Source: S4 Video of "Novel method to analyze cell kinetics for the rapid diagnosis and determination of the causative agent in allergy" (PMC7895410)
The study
The authors place human blood cells in a gradient of patient serum or lymphocyte culture supernatant, film them in an EZ-TAXIScan chemotaxis chamber, and ask whether their movement can serve as an allergy test.

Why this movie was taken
It is one of a set comparing sera from several patients with a positive control (supernatant of PHA-stimulated lymphocytes). Here the serum is from patient P5, who had no allergy-like symptoms when blood was taken. The cells are a granulocyte-rich fraction from a volunteer without allergy, unlabelled, seen by transmitted light. Single panel: cells were loaded in the lower well, serum in the upper well; the area between is 4 µm deep with a gradient length of 250 µm. Images were recorded every 2 min; the text gives 0–100 min for this set, but the movie has 25 frames and no printed clock, so the time per movie frame is unsure. No scale bar.

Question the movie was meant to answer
Do the granulocyte-rich cells move in the gradient of this patient's serum, and if so how fast, how far, and does this change with time?

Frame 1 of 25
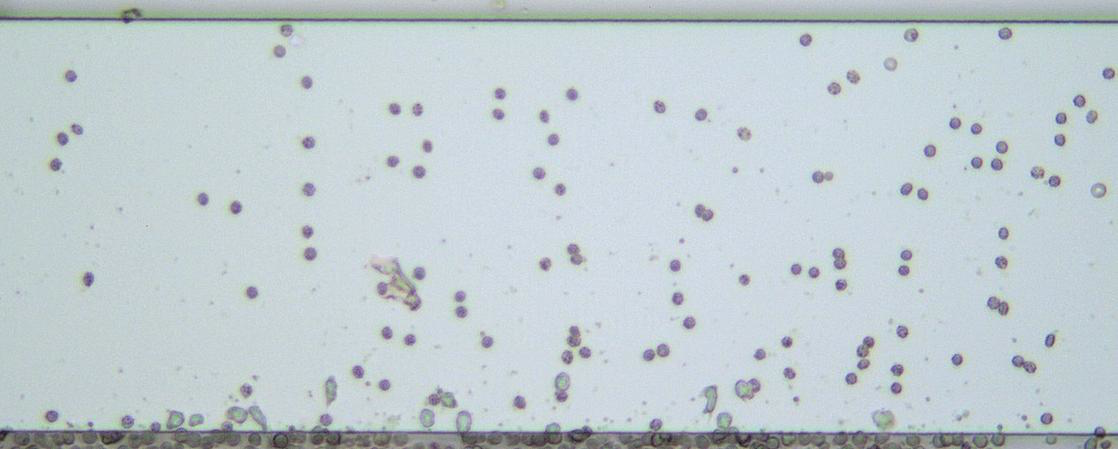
Granulocytes, mostly neutrophils in blood, find their way by reading chemical gradients. Receptors for ligands such as C5a, chemokines or formyl peptides signal through Gi, actin polymerises on the side with more ligand, myosin contracts the rear, and the cell crawls. Here the granulocytes from a non-allergic volunteer start in the lower well, with serum from symptom-free patient P5 diffusing down from the upper well. The experiment asks whether that serum carries enough attractant to draw them across the 250 µm terrace, and how their speed and reach change with time.

At the start, the granulocytes are only beginning to enter. About a dozen large, pale, granular cells, probably granulocytes squeezed flat by the 4 µm ceiling, lie at or just beyond the lower edge, next to the crowded well. A few are elongated, which suggests polarity, but a single frame cannot show movement.

The many small, dark, round cells already scattered over the terrace are probably leftover red cells: taking the terrace as 250 µm, they are about 7 µm wide, and they show no protrusions. They have no crawling machinery, so loading flow most likely carried them there, and their spread should not be counted as chemotaxis.

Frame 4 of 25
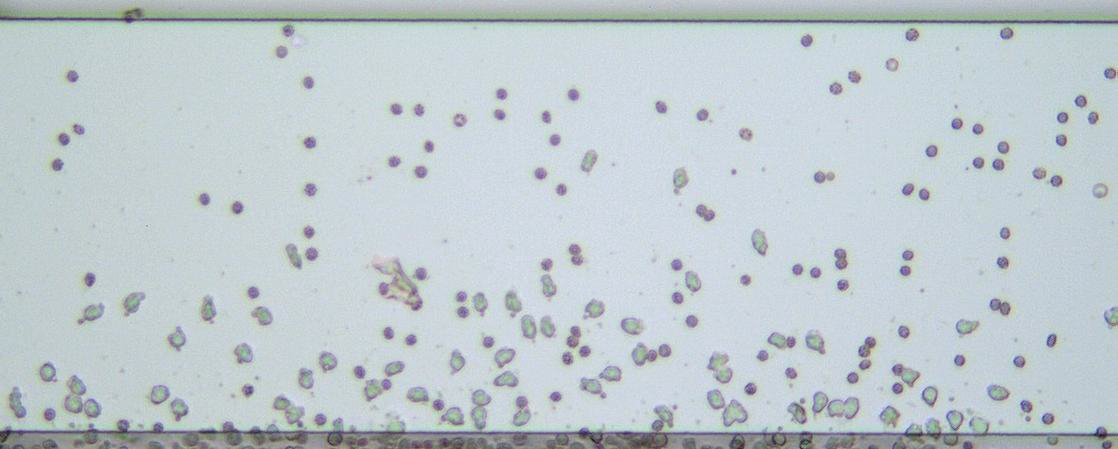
The granulocytes are crawling strongly toward the serum, so even serum from this symptom-free donor draws or stimulates them. About a dozen cells at the edge have become roughly sixty on the terrace. The front-runners are now about two-thirds of the way across, while most cells are still in the lower third. The leading edge advances about 50 µm per frame with no obvious slowing, or roughly 12–25 µm/min if a frame is 2–4 min, a normal range for neutrophils.

Active migration fits better than flow, because the small round cells between them typically shift less than 1 µm per frame, which also supports their being red cells. The one drifter, a pale ring-shaped cell that settled onto the terrace, slid about 30 µm away from the serum and then stopped, so any brief settling flow ran against the granulocytes. Many granulocytes have a broad body toward the serum and a small knob trailing toward the cell well, probably the uropod, where myosin pulls the rear in. Some point sideways, so steering is imperfect, and random crawling out of the crowded well may contribute. The attractant is unknown; complement C5a in the serum is one guess.

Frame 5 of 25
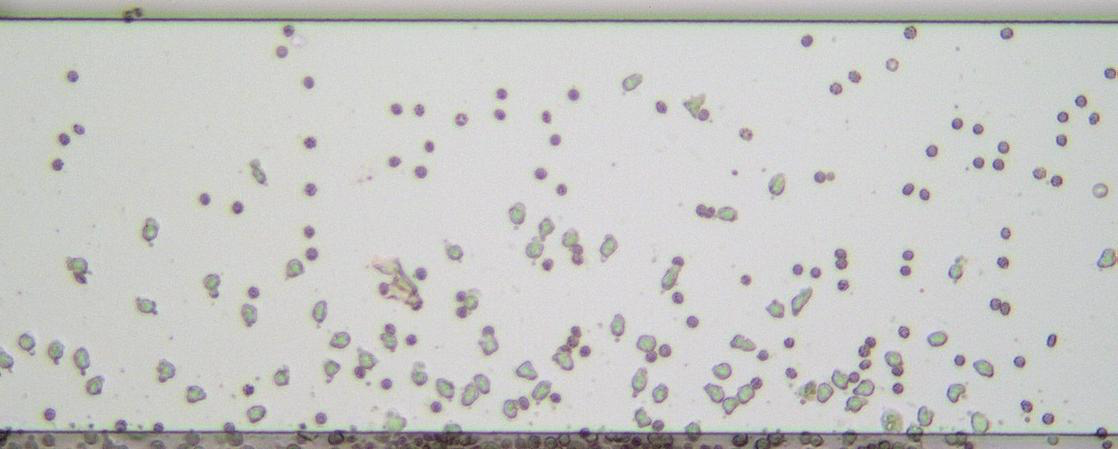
The granulocytes keep crawling toward the serum at an undiminished pace. The two leaders gain about 45–55 µm to reach roughly 80–85% of the way across, while a cluster behind them moves up by a similar distance, probably as the same cells. This shared direction strengthens the case for chemotaxis over random spread, though without a gradient-free control it cannot separate steering from serum-stimulated crawling that empties a crowded well.

Advancing cells still carry the small knob on the side facing the cell well, as expected if actin keeps building the broad front while myosin retracts a uropod. Most red cells stay fixed, which again argues against flow, but one has shifted about 6 µm toward the serum with a granulocyte pressed directly behind it, so the crawling cell probably pushed it.

The strip beside the cell well looks slightly thinner, perhaps because entry is slowing as the first responders move on.

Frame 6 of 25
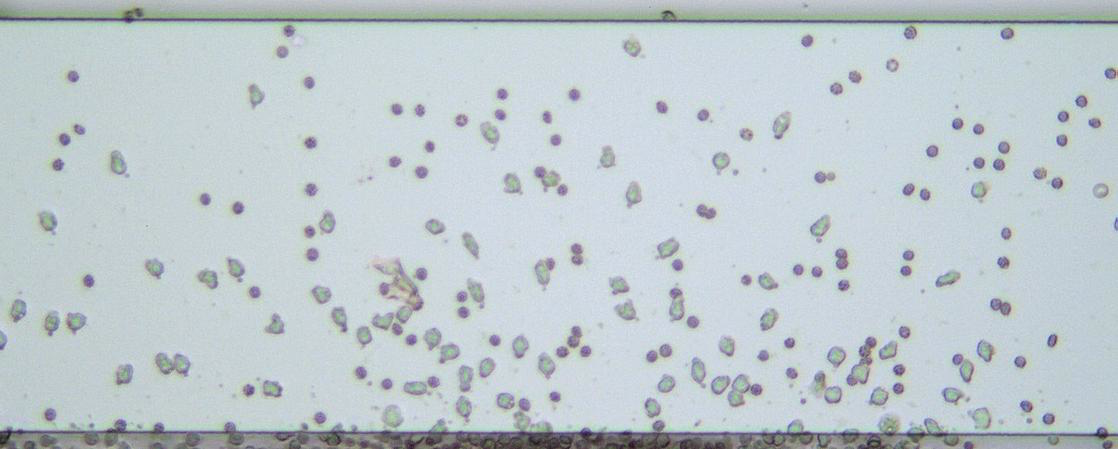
The granulocyte wave now fills the terrace: about fourteen cells are in the half nearer the serum, roughly double the last frame. One cell appears newly at the serum-well edge, most likely one of the two leaders completing the crossing. Well-separated followers gained about 25–45 µm, against about 50 µm for the leaders earlier, so they are a little slower and differ between cells, perhaps with receptor level or priming. They nevertheless keep heading up the path the leaders took, so the serum cue is probably still being read along it.

Granulocytes still trail the uropod toward the cell well. Several squeeze past red cells that stay in place, and the red cell pushed in the last frame has slid back about 6 µm now that the granulocyte behind it has moved on.

The strip beside the cell well has thinned again, which favours slowing entry, although a few new cells are at the edge. A few large, rounded cells there have hardly moved; one is pale and spread thin. They may be unresponsive, damaged or another leukocyte type.

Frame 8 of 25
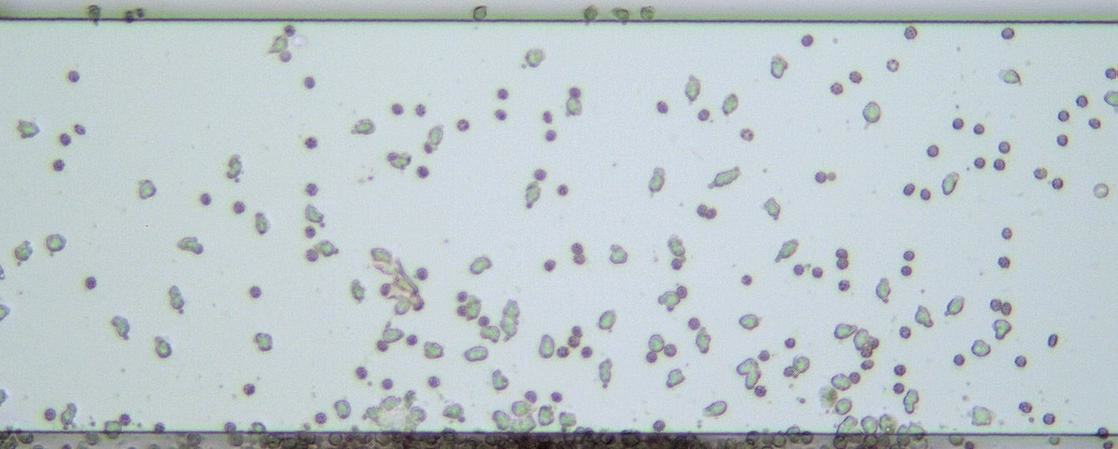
The granulocytes are now crossing the whole gradient in numbers: about five cells sit at the serum-well edge, up from one. A few cells from the upper third gained about 40–55 µm in the first frame step and reached the edge in the next, but the typical cell in the serum half makes nearer 20 µm. The spread in speed may reflect differences in priming or adhesion. Leading cells keep going near the source, so their receptors are probably not yet saturated or desensitised.

Entry did slow behind the first wave, and it has now resumed: the strip beside the cell well refills, partly as a cluster. That cluster has formed around the pale, thinly spread granulocyte, with several darker cells pressed round its rim. In other work neutrophils swarm onto damaged or dying cells, with LTB4 and other released attractants drawing them (PMC9038224). That is a possible reading here, but nothing reports LTB4 or cell death, and simple crowding at the entry could also collect cells.

One red cell was displaced about 12 µm toward the serum with a granulocyte close behind, so pushing happens again. Other red cells stay put, as does a large rounded cell near the entry edge.

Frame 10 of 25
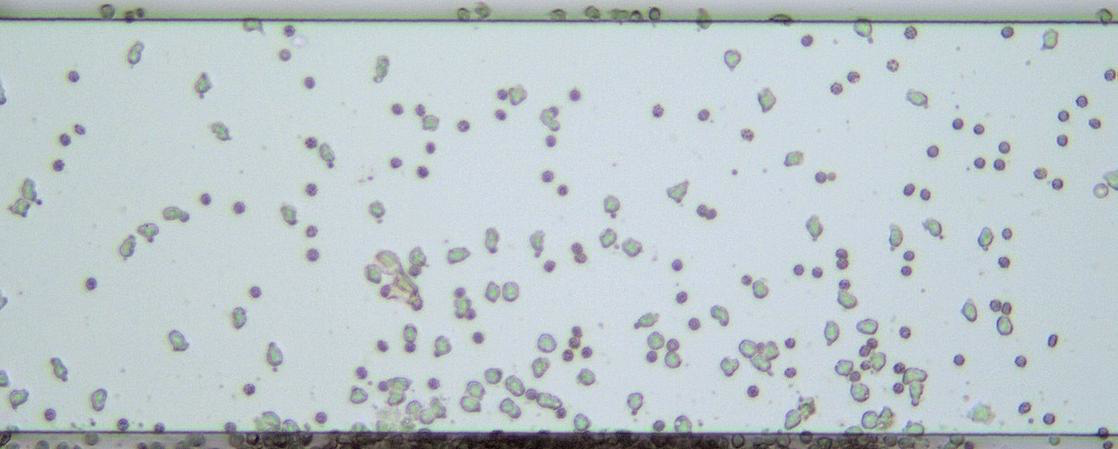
The granulocytes have settled into a stream: about twenty to twenty-five still occupy the half nearer the serum, while those at the serum-well edge have risen from about five to ten or so, so arrivals are replaced by cells from behind. Cells beside the cell well are also spreading onto the terrace, although a group still presses round the pale, spread cell at the entry.

Speed is more uneven. Well-separated cells mostly advance about 10–25 µm per frame step, with only a few near 40 µm. The fastest may have already finished, or a flattening gradient may be steering the rest less well. Two cells slowed or turned sideways at the serum edge, which weakens my suggestion that receptors near the source remain unsaturated, although the edge itself could deflect them.

One granulocyte in the lower half stayed beside a red-cell group and changed from elongated to round, so it probably lost polarity. Several others linger at a strand of debris, perhaps adhering to it. Most red cells remain fixed, so flow still cannot explain the stream.

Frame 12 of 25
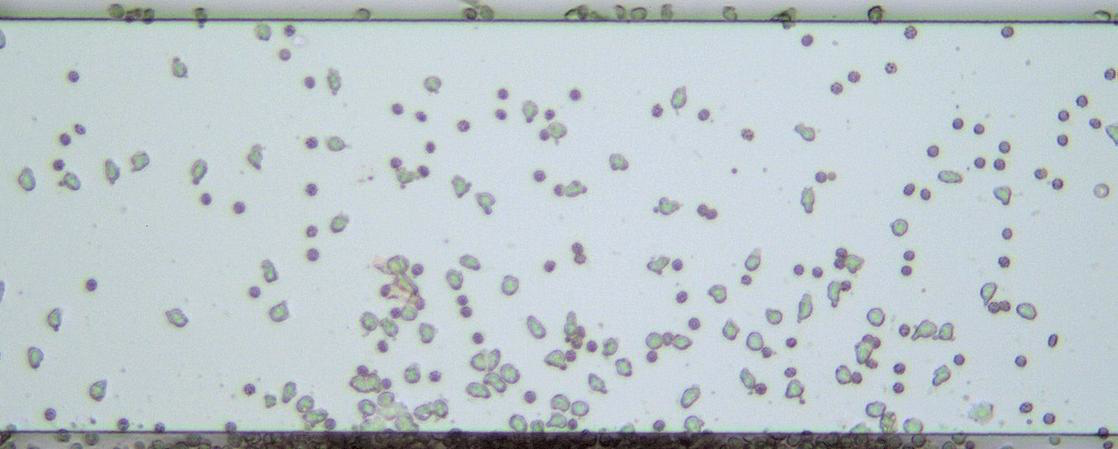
The granulocytes are still crossing, but more slowly and less evenly, so "stream" in my last note was generous: the quarter nearest the serum has thinned from about thirteen cells to about seven, although a few more have collected at the serum-well edge. Cells in the upper two-thirds mostly gain about 5–20 µm per frame step, against about 50 µm for the first leaders. Fading of the gradient or receptor desensitisation could explain this; so could selection, with the quickest cells having already finished.

Polarity may now separate the cells. Several with a clear trailing uropod keep advancing, while one round granulocyte in the lower half shifts only about 4 µm over both steps, probably for lack of a stable actin-built front. A few polarised cells turn sideways, suggesting looser steering. Many others remain bunched beside the cell well.

A granulocyte squeezing between two red cells displaced one by about 6 µm, while most red cells stayed fixed.

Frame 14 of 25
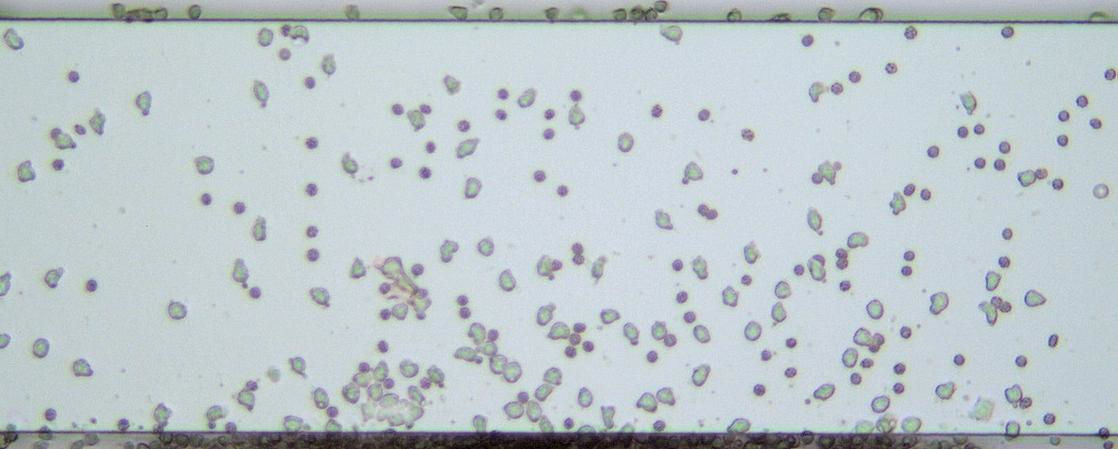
The granulocytes are still delivering new cells to the serum side: the quarter nearest the serum has refilled from about seven to about fourteen. With so few cells, swings of this size can arise by chance, so the thinning I noted last time is weak evidence for a fading gradient.

The fall in pace is firmer evidence that the response is weakening. One polarised cell covers about 16 and then 24 µm to reach the serum edge and others make 10–20 µm per step, but the typical cell beyond the lower third now gains only about 6 µm. One granulocyte just short of the serum well has stayed put throughout, and a neighbour drifts mostly sideways, so desensitisation or a flatter gradient remains possible.

By the cell well, granulocytes stay packed round the pale, spread cell, while others enter beside the clump. Attraction to that cell, adhesion or plain crowding could hold them there. One passing granulocyte nudged a red cell about 5 µm back toward the cell well, which again fits contact, not flow.

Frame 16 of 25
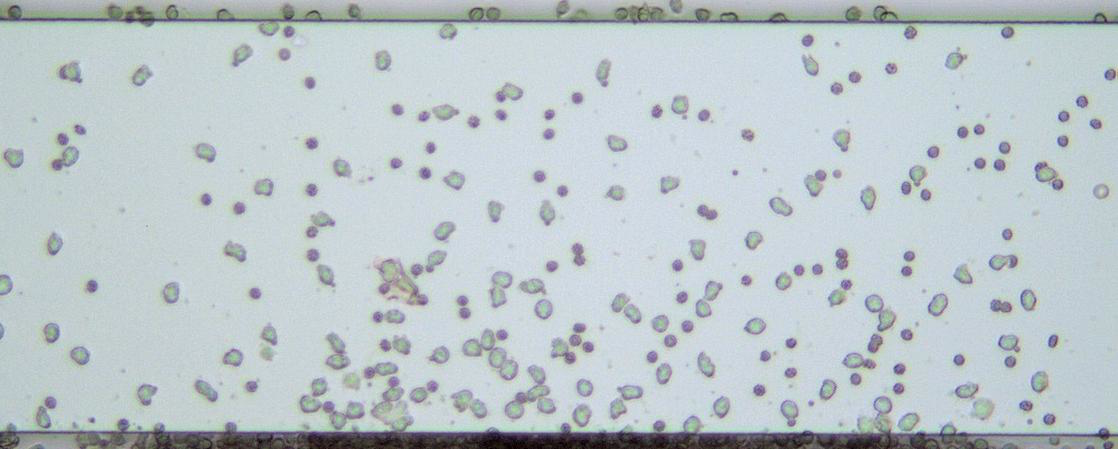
The granulocytes keep crossing, and the packed clump beside the cell well is breaking up into separate cells, while the pale, spread cell they surrounded stays behind. Contact with it was therefore weak and reversible. One of the cells lingering at the debris strand also pulled free, rounded its end and moved on toward the serum, while another stayed at its far end.

Pace remains low: the typical cell beyond the lower third gains about 7 µm per step, and the better movers near the serum about 10–18 µm. The quarter nearest the serum still holds about a dozen and several have reached the edge, so the serum probably still provides a usable cue, although persistent crawling could contribute.

Two pale, thin bodies without the usual dark outline also move toward the serum: a small one gains about 6–8 µm per step in the first step and then less, and a larger one leaves the edge of the clump. Red cells close by stay fixed, so they may be spread or fragmented granulocytes that still crawl.

Not all cells respond: a touching pair of round granulocytes in the lower third hardly moved and lacks a clear uropod. A passing granulocyte shoved one red cell about 6 µm sideways.

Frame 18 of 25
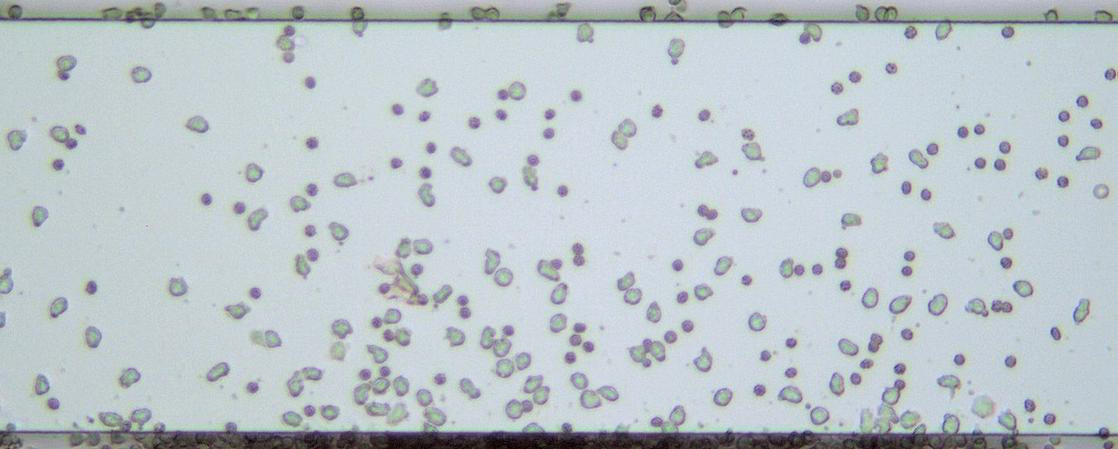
The granulocytes keep supply and loss in rough balance: about a dozen still occupy the quarter nearest the serum, with cells that reach the edge replaced from behind. Pace has slipped further. The best movers close to the serum gain about 10–18 µm per step, but the typical cell makes only about 5 µm, and at least two rounded cells in the same zone barely move. Because movers and stationary cells share this zone, a fading gradient alone is unlikely to explain the stalling; local contact, desensitisation or lost polarity could contribute.

The granulocyte that had stayed on the debris strand has now come off and moved toward the serum, so any attachment there was reversible. By the cell well, the clump round the pale spread cell has dispersed further while cells still crowd at another entry point. The two thin, pale bodies keep advancing toward the serum, the larger by about 8–10 µm per step, with red cells beside them still, which favours slow crawling over drift.

Passing granulocytes displaced two red cells by about 10 µm, one sideways and one toward the serum, while most stayed fixed, again supporting contact over flow.

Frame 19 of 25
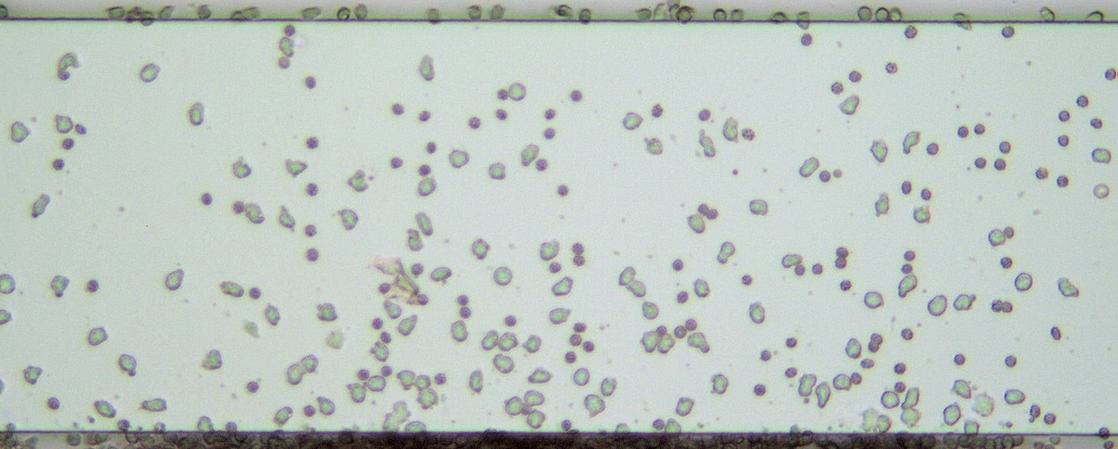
The granulocytes nearest the serum are finishing faster than they are replaced in this step: four lying within about 16 µm of the serum well are gone from the terrace, most likely over its edge, and the nearest quarter drops from about twelve cells to about nine. One frame cannot tell whether supply is failing, since the count is small and cells still crowd at the entry.

Pace is low: the typical cell gains about 2–7 µm, with the best near 14 µm. Polarity probably matters more than position for who moves: in the lower half, an irregular, elongated granulocyte moves about 10 µm away from its round neighbour, which stays put, so the attractant level they share cannot alone explain the stall. Two granulocytes just past the debris also advance unequally, about 14 and 5 µm. Near the serum, some cells change shape with little net movement, so active protrusion need not produce travel.

One red cell shifts about 6 µm toward the serum ahead of a granulocyte cluster, another probable push.

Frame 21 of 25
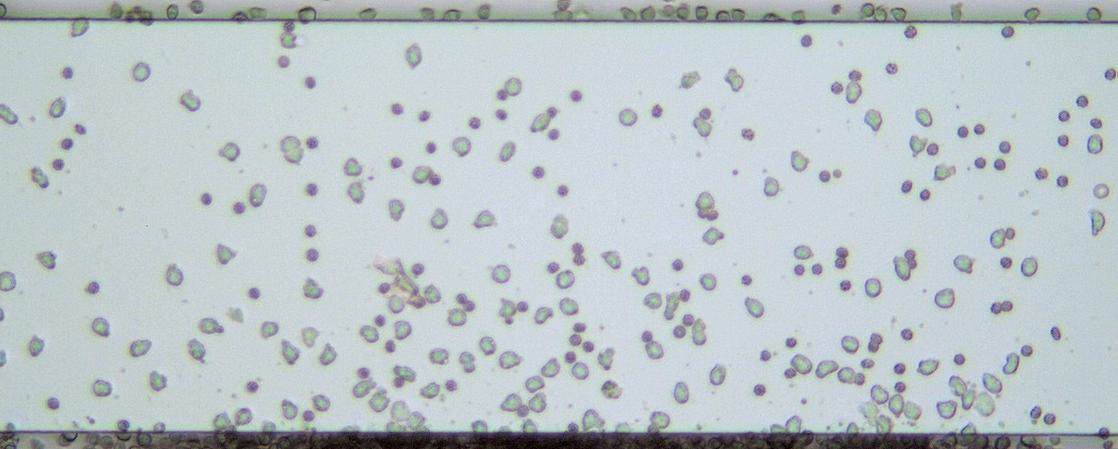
The granulocytes are still supplying the serum side: the nearest quarter rises from about nine cells to about fourteen, so the shortfall in my last note was a passing fluctuation and not failing supply. Two cells are fast: one gains about 18 then 22 µm toward the serum, another 21 then 9 µm. The cue, or persistence along it, can therefore still sustain quick crawling, but these are exceptions, since the typical cell beyond the lower third now gains only about 3–6 µm. The population is also losing its polarised shape: isolated granulocytes are now about 1.25 times as long as wide, against about 1.4 in the first wave, and about a third are nearly round. A loss of polarity across the population fits a weakening cue or desensitised receptors.

Steering is imperfect. One granulocyte beside the debris apparently backs up about 10 µm toward the cell well and settles against it, perhaps through adhesion. Another appears briefly just inside the serum edge and then is gone; with no matching cell approaching, it probably stepped back from the serum well, where little gradient would guide it.

A round granulocyte in the lower half stays fixed throughout while elongated cells pass. A granulocyte pushing from behind displaces one red cell by about 10 µm, and most others hold still.

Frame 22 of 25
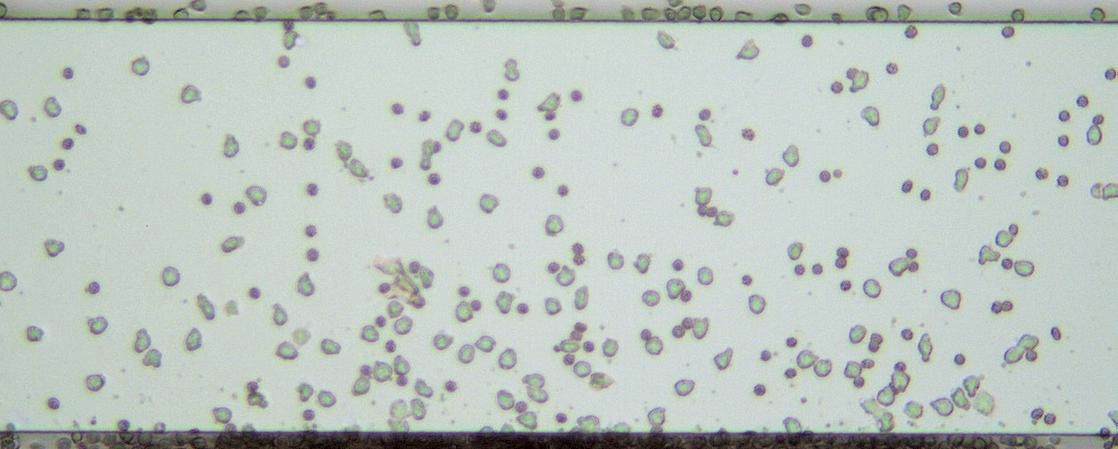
The granulocytes keep the nearest quarter stocked at about fourteen or fifteen, as one near the edge disappears, probably into the serum well. A few cells close to the source still gain about 10–20 µm and one probably nearly 30 µm, so some can still read a cue or keep their heading. Most do not: the typical cell beyond the lower third advances about 3–5 µm, and a round cell among the movers stays put.

Contacts between granulocytes remain reversible. A touching pair in the upper half apparently separates, with one member moving on, while two others advance in tandem.

In the lower half, a granulocyte wedges into a group of red cells and becomes elongated sideways, probably because its soft, lobed nucleus and cortex allow it to deform. Two red cells shift only about 2–3 µm while the others hold, so here the granulocyte yields more than the obstacles. Nearby, a tapered cell rounds up without advancing, as expected if polarity is lost, though this may be temporary. The small pale body keeps creeping toward the serum, about 4–5 µm in this step.

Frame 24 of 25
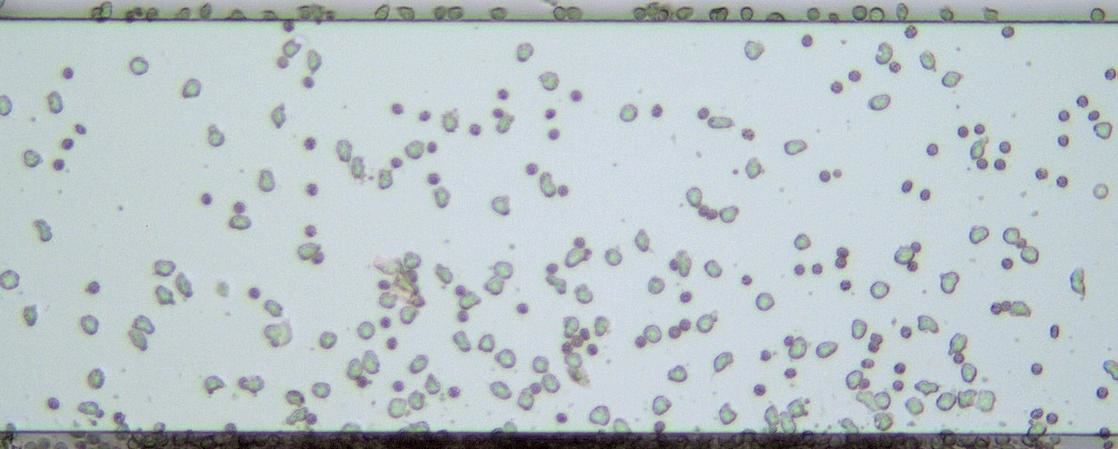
The granulocytes still crowd the serum side, with the nearest quarter up to about seventeen or eighteen even though two near the edge have gone, probably into the serum well. Slower travel, with cells lingering longer, helps explain the build-up: the typical cell beyond the lower third now advances only about 1–3 µm per step, and about four in ten isolated granulocytes are nearly round. A few late cells remain quick: one near the serum gains about 20 µm in each step, and an elongated cell in the lower half covers nearly 30 µm in the second, still short of the leaders' 50 µm. Some cue is therefore probably still readable, or these cells keep crawling on their own polarity.

In the lower half, a granulocyte meets the larger pale, thin body and ends up overlapping it. This could be early engulfment, or only crawling over it; the frames cannot decide, but the pale body had been travelling by itself, so it is not simply an inert cell ghost. The smaller pale body moves about 6 µm per step toward the serum with no granulocyte pushing it, while nearby red cells hold still. It may be a motile, thinly spread granulocyte or a fragment of one.

